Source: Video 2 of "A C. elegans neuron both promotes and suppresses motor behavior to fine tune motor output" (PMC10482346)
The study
The authors use optogenetics, laser ablation, calcium imaging and genetics in C. elegans to ask what the RIM interneurons do in the circuit that controls backward crawling (reversals).

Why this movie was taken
It is the ATR-supplied condition of an optogenetic test; a companion movie shows worms without ATR. The worms express Chrimson, a red-light-driven channelrhodopsin, in RIM (gcy-13 promoter). Chrimson needs all-trans retinal (ATR), and these worms were grown with it (label "RIM::Chrimson, ATR+", present in the last frame but not the first). According to the methods, day 1 adults crawl freely on a retinal-free agar plate with a thin layer of bacteria and receive one 5 s pulse of 590 nm amber light. The view is a single greyscale panel; about six worms appear as small dark curved lines, and no fluorescent marker is shown. The blurred side bands are padding. No clock or scale bar is visible in the first and last frames, and the time of the pulse within the movie is not given.

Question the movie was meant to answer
Does the worms' crawling change when RIM is stimulated with light, and if so, how?

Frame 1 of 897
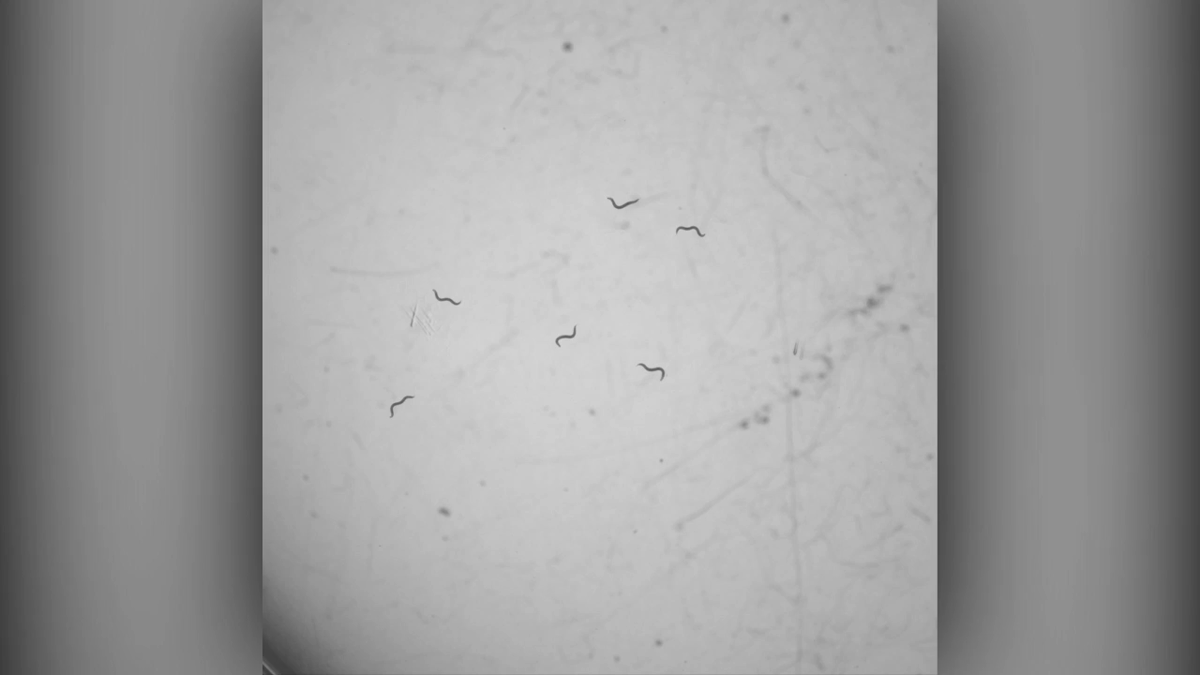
Six adult *C. elegans* are lying on a thin bacterial lawn, each bent into the shallow, S-shaped wave that body-wall muscles make when dorsal and ventral sides contract alternately. From other work, the direction of that wave depends on competing premotor interneurons: AVB and PVC favour forward crawling through B-type motor neurons, whereas AVA, AVD and AVE drive reversals through A-type motor neurons. RIM, a pair of head neurons, sits beside the backward group, coupled to AVA and AVE by gap junctions and releasing tyramine and glutamate. Earlier studies gave it both reversal-promoting and reversal-suppressing roles, so depolarising it is a real test.

Here RIM carries Chrimson, made functional by the retinal these worms were fed. Amber light should open the channel, admit cations and depolarise RIM within milliseconds; any change in crawling would then report how that signal passes through the circuit to muscle.

For now the worms look like a baseline population: they are spread apart, oriented differently, and none is tightly coiled or limp and straight. Their posture fits active crawling, but one still frame cannot show whether a worm is moving forward, reversing or pausing, and nothing here indicates that the pulse has begun.

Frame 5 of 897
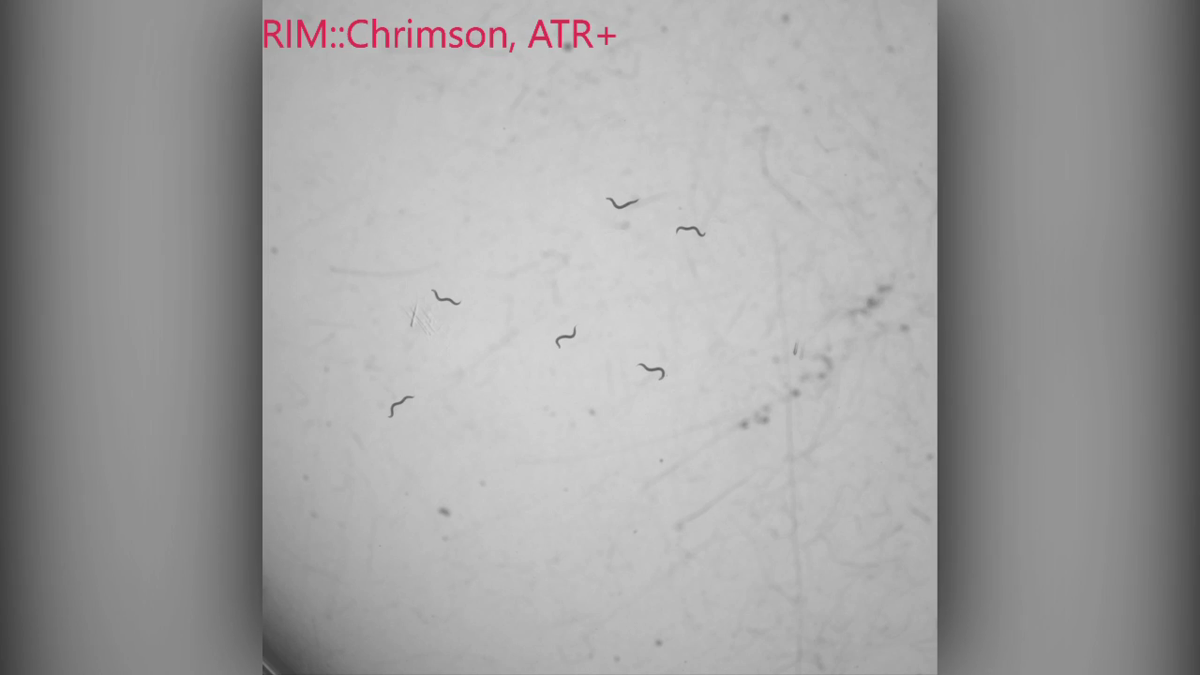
The six worms have barely moved over these four frames, and each keeps the same pattern of bends along its body. At most, one or two have slid by a tiny fraction of a body length along their own axis, too little to say which way any of them is crawling. That fits muscle speed: from other work, a body wave in a worm on agar takes roughly a second or more to pass from one end to the other, so a few frames probably catch only a sliver of one cycle.

The caption that has appeared names the genotype and the retinal feeding. It stays to the end of the movie, so it does not mark the 5 s pulse. No worm abruptly stops or changes its bending, so there is no behavioural sign yet that RIM has been driven, and these frames still serve best as the starting posture.

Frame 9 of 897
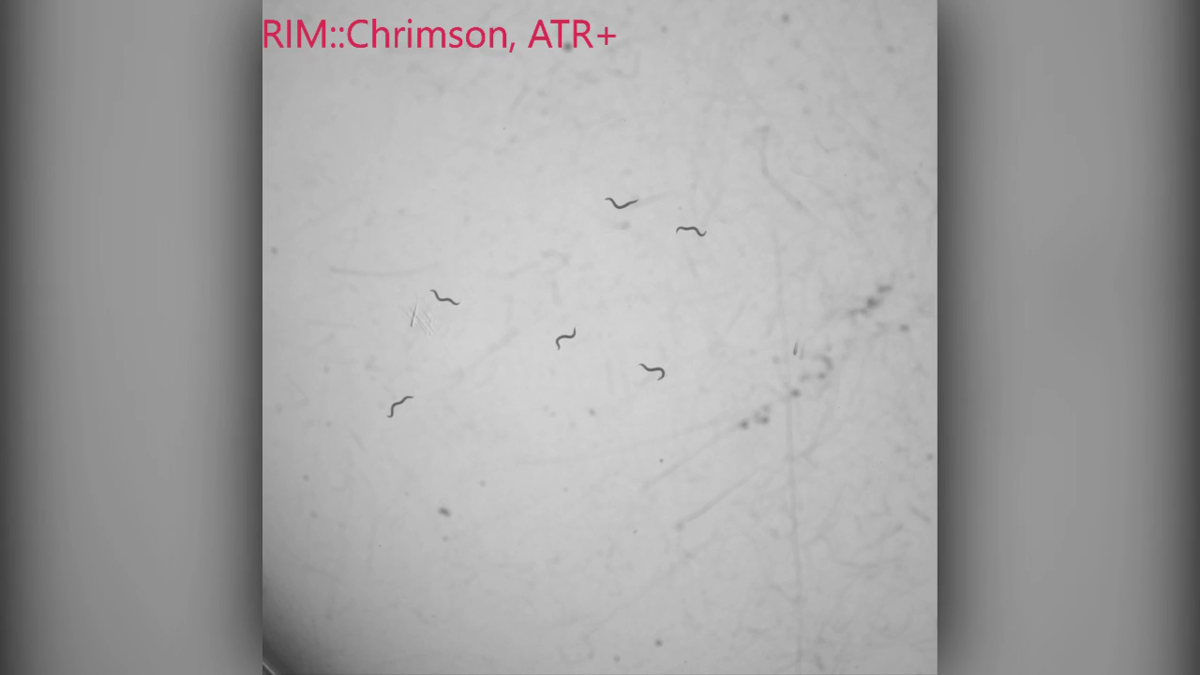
The worms are probably still crawling under their own undirected motor drive, creeping along the line of the body at only a few hundredths of a body length over four frames. The shifts are close to the limit of what can be resolved, but they do not all point the same way and marks on the agar stay put, so movement of the plate or camera is an unlikely explanation. Each worm keeps its bends while it slides, as expected when muscle waves push the body along its own track.

Head and tail cannot be told apart at this size, so these small slides could be forward crawling or slow backing. No worm visibly stops or switches direction, and there is no shared change across the group of the kind a simultaneous light pulse might cause. RIM's effect on the reversal circuit therefore remains untested here.

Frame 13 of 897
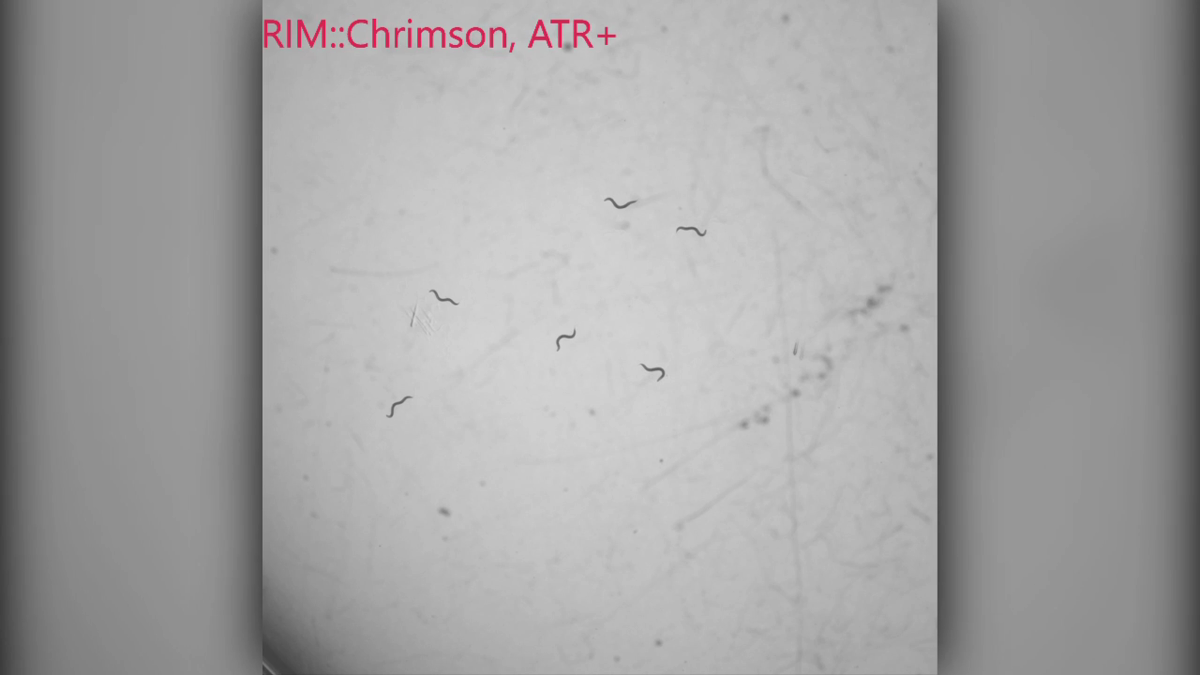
The worms' motor circuits seem to be holding the same crawling state. Several bodies again creep by only a few hundredths of a body length, roughly along their own axis. The uppermost worm, the two nearest the left edge of the group and the central worm all slide toward one side, while the worm beside the uppermost one and the lowest worm on the other side of the group edge the opposite way. Bend patterns are essentially kept, with no new deep head or tail bend.

Opposed drifts suit animals each running its own rhythm, since driving RIM in all of them at once should tend to produce changes locked to the same moment. None appears, so the pulse has probably not begun, although a response too slow to show over four frames cannot be excluded.

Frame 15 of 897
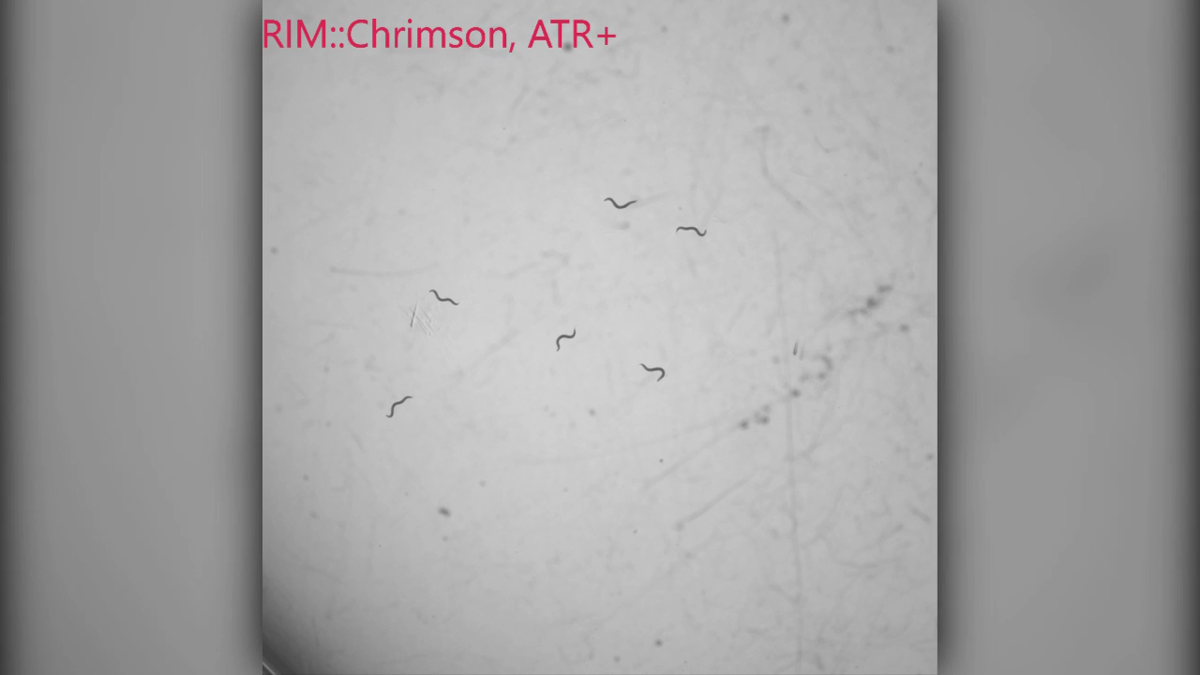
The worms reveal nothing new about their motor state here: all six keep exactly the same bends and places because the movie repeats a single camera image across these two frames. Their stillness therefore does not mean that muscle has stopped contracting or that the motor circuit has paused, and it does not argue against the opposed drifts described in the last note.

Nothing suggests that RIM has been driven yet. Chrimson can depolarise a neuron within milliseconds, but behaviour appears only after the signal has passed through premotor interneurons and motor neurons and the muscles have moved the body. The next fresh image is needed before the baseline can be extended.

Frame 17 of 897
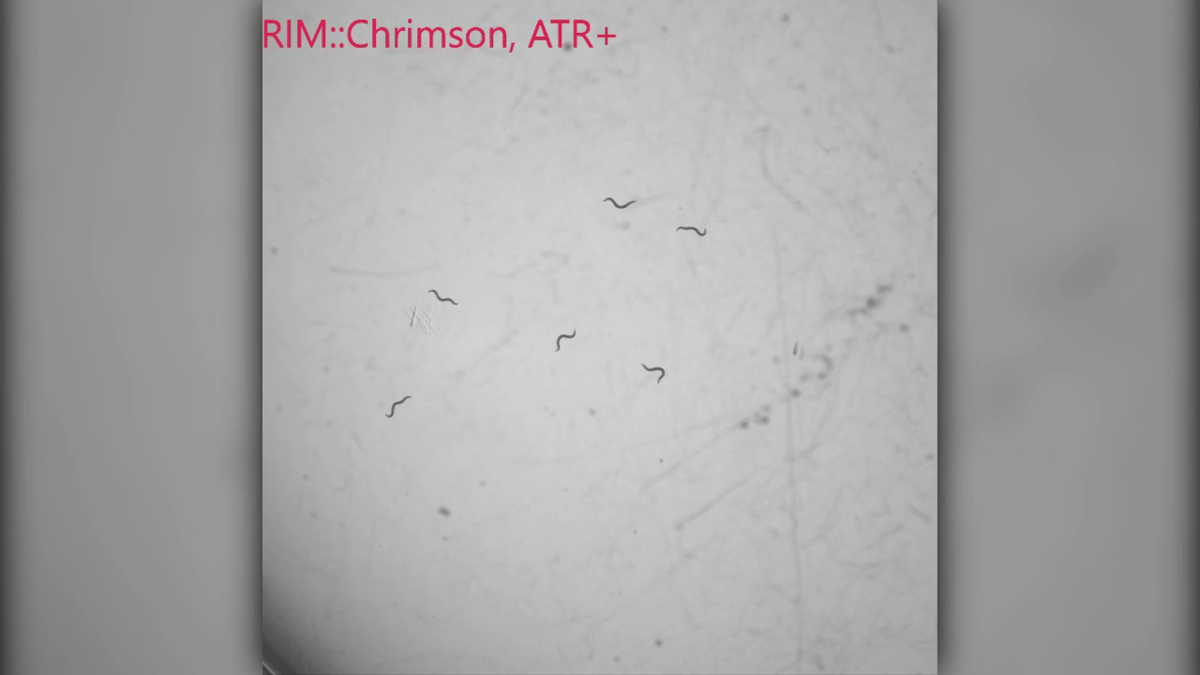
The worms' motor circuits appear to be holding each animal in the crawling state it was already in. The uppermost and central worms creep about two hundredths of a body length in the directions suggested two notes ago, and both right-hand worms edge the other way by slightly less. The two worms on the left edge of the group move least, and all six keep their bends. These steps are near the limit of resolution, but their agreement with the earlier drifts modestly strengthens the view that the worms are slowly crawling rather than paused.

If those drifts are real, these animals have not switched direction, so the balance between the forward and backward premotor neurons has probably not tipped in them. There is still no shared change that would point to RIM activation, although light onset within the last frame or two could go unnoticed.

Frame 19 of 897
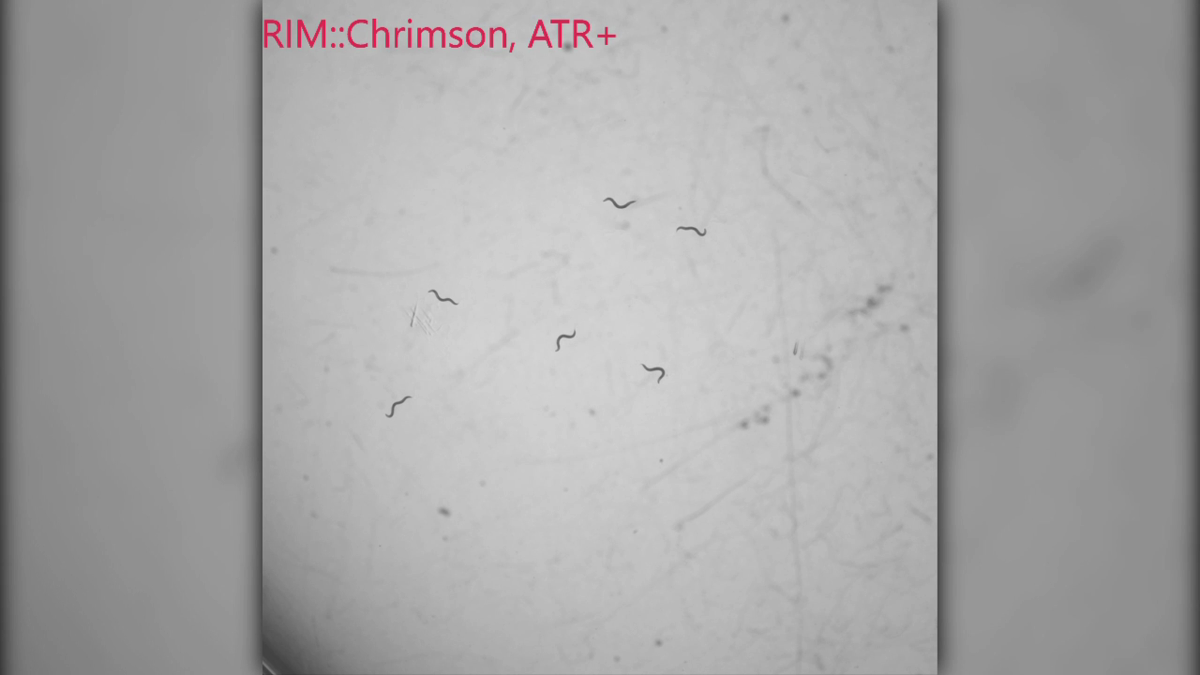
The worms give no new evidence about crawling over these two frames: all six are in exactly the same posture and place because the same camera image is shown twice. This cannot mean that their motor circuits have paused, and the slow drifts of the last note are neither supported nor weakened.

No worm deepens a bend, straightens or backs along its track, but none could have done so visibly. There is still no behavioural sign that RIM has been depolarised, and whether RIM drive tips the animals into reversal, slows them or does neither remains open.

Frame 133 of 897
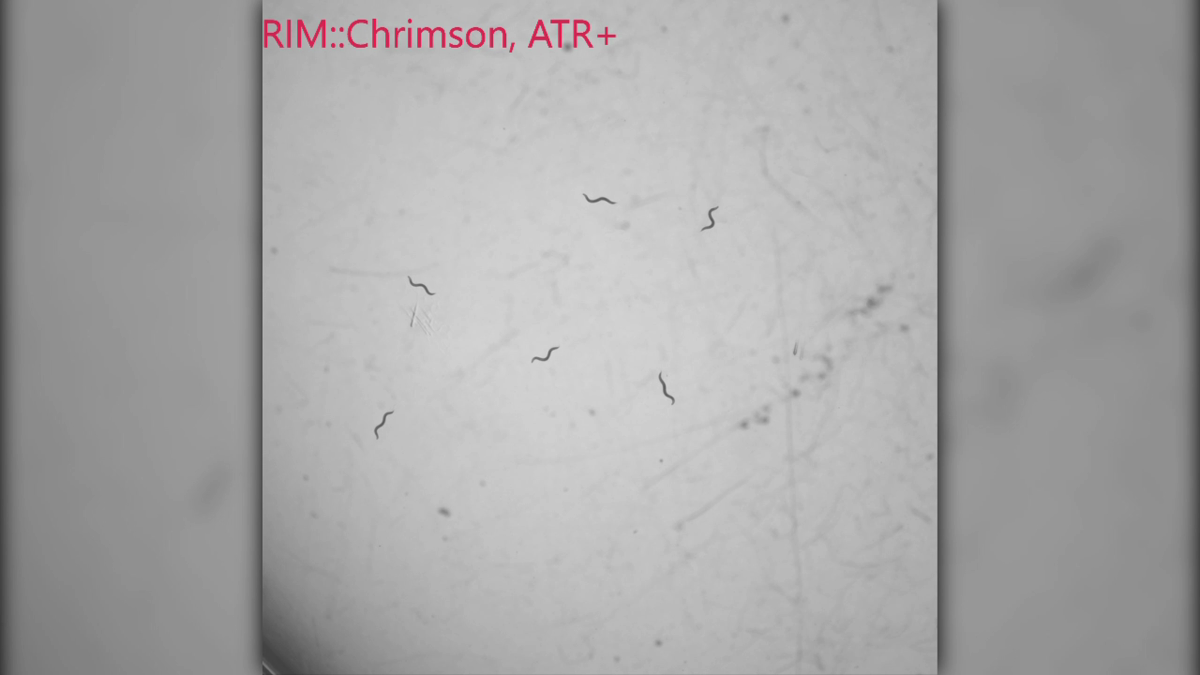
All six worms are crawling steadily, probably forward, so their motor circuits appear to remain in an undisturbed baseline state. Each travels roughly half to three-quarters of a body length without backing up or pausing for long, confirming that the tentative drifts in earlier notes were real locomotion.

Two animals suggest which end is the head. The right-hand worm of the upper pair curves its leading end into a new heading, and the rest of its body follows. The lower worm on that side extends out of its hooked posture and carries on along the new course. That is how head-led steering looks, with B-type motor neurons passing each bend toward the tail, probably under AVB drive.

The two turns begin from different postures and the other four worms largely hold course, so this looks like individual steering. No shared reversal or halt points to RIM depolarisation yet.

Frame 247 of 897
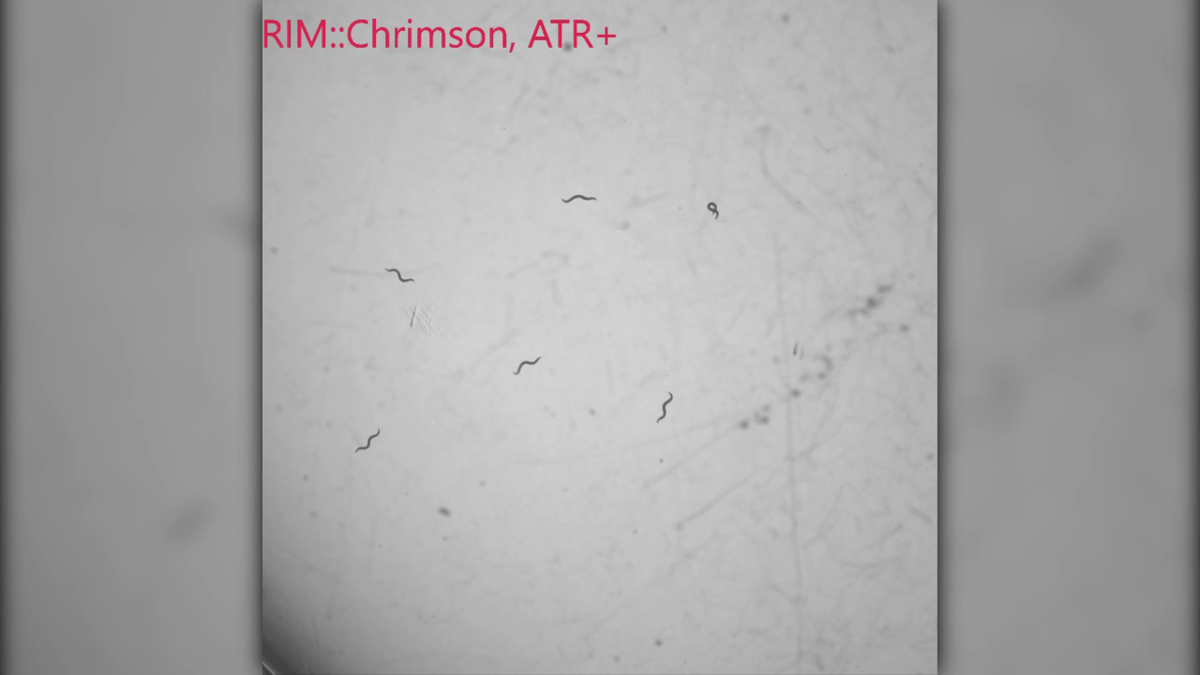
The worms still behave as independent crawlers, and two of them are making sharp turns, with no shared response that would point to RIM being driven. The right-hand worm of the upper pair hooks one end progressively tighter until its body closes into a loop, hardly travelling meanwhile. This resembles an omega turn, in which prolonged contraction along one side brings the head back toward the tail. In other work these bends are usually ventral, involve head motor neurons such as SMD and RIV, and often follow a reversal, but no clear backing precedes this one.

The lower right-hand worm folds its leading end sideways, and the bend passes back along the body as it sets off on a new heading, consistent with head-led forward steering.

The other four worms keep advancing roughly half a body length or more along their earlier courses. Simultaneous RIM activation should probably not leave them so unaffected, so spontaneous reorientation remains the simplest explanation for the two turns.

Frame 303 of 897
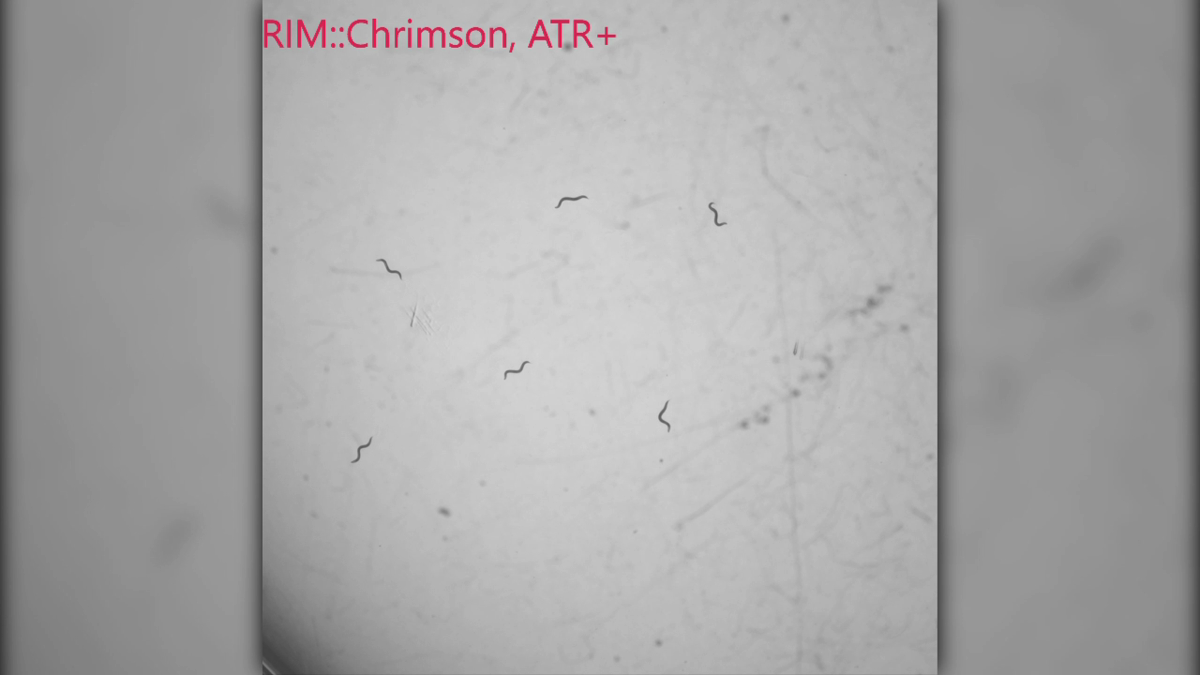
The upper right worm completes an omega turn and goes back to an ordinary crawling wave, while the other five keep advancing. The end that led into the loop has crossed the body and now extends away on a new course, while the former trailing end is drawn round through the shrinking loop until only a hook remains and the body opens into a shallow S. That order, with one end leading into and out of the loop and the rest of the body following its path, makes it probable that this end is the head and that the deep bend is passing toward the tail, as in the exit from an omega turn in other work, rather than the body simply uncurling.

The lower right worm swings its leading end to the other side and creeps onward, again like head-led steering. The remaining four worms advance roughly a quarter to a third of a body length along their earlier courses, at about the same pace per frame as before. With no shared stop, slowing or backing, forward motor drive probably still dominates, and nothing indicates that RIM has been activated.

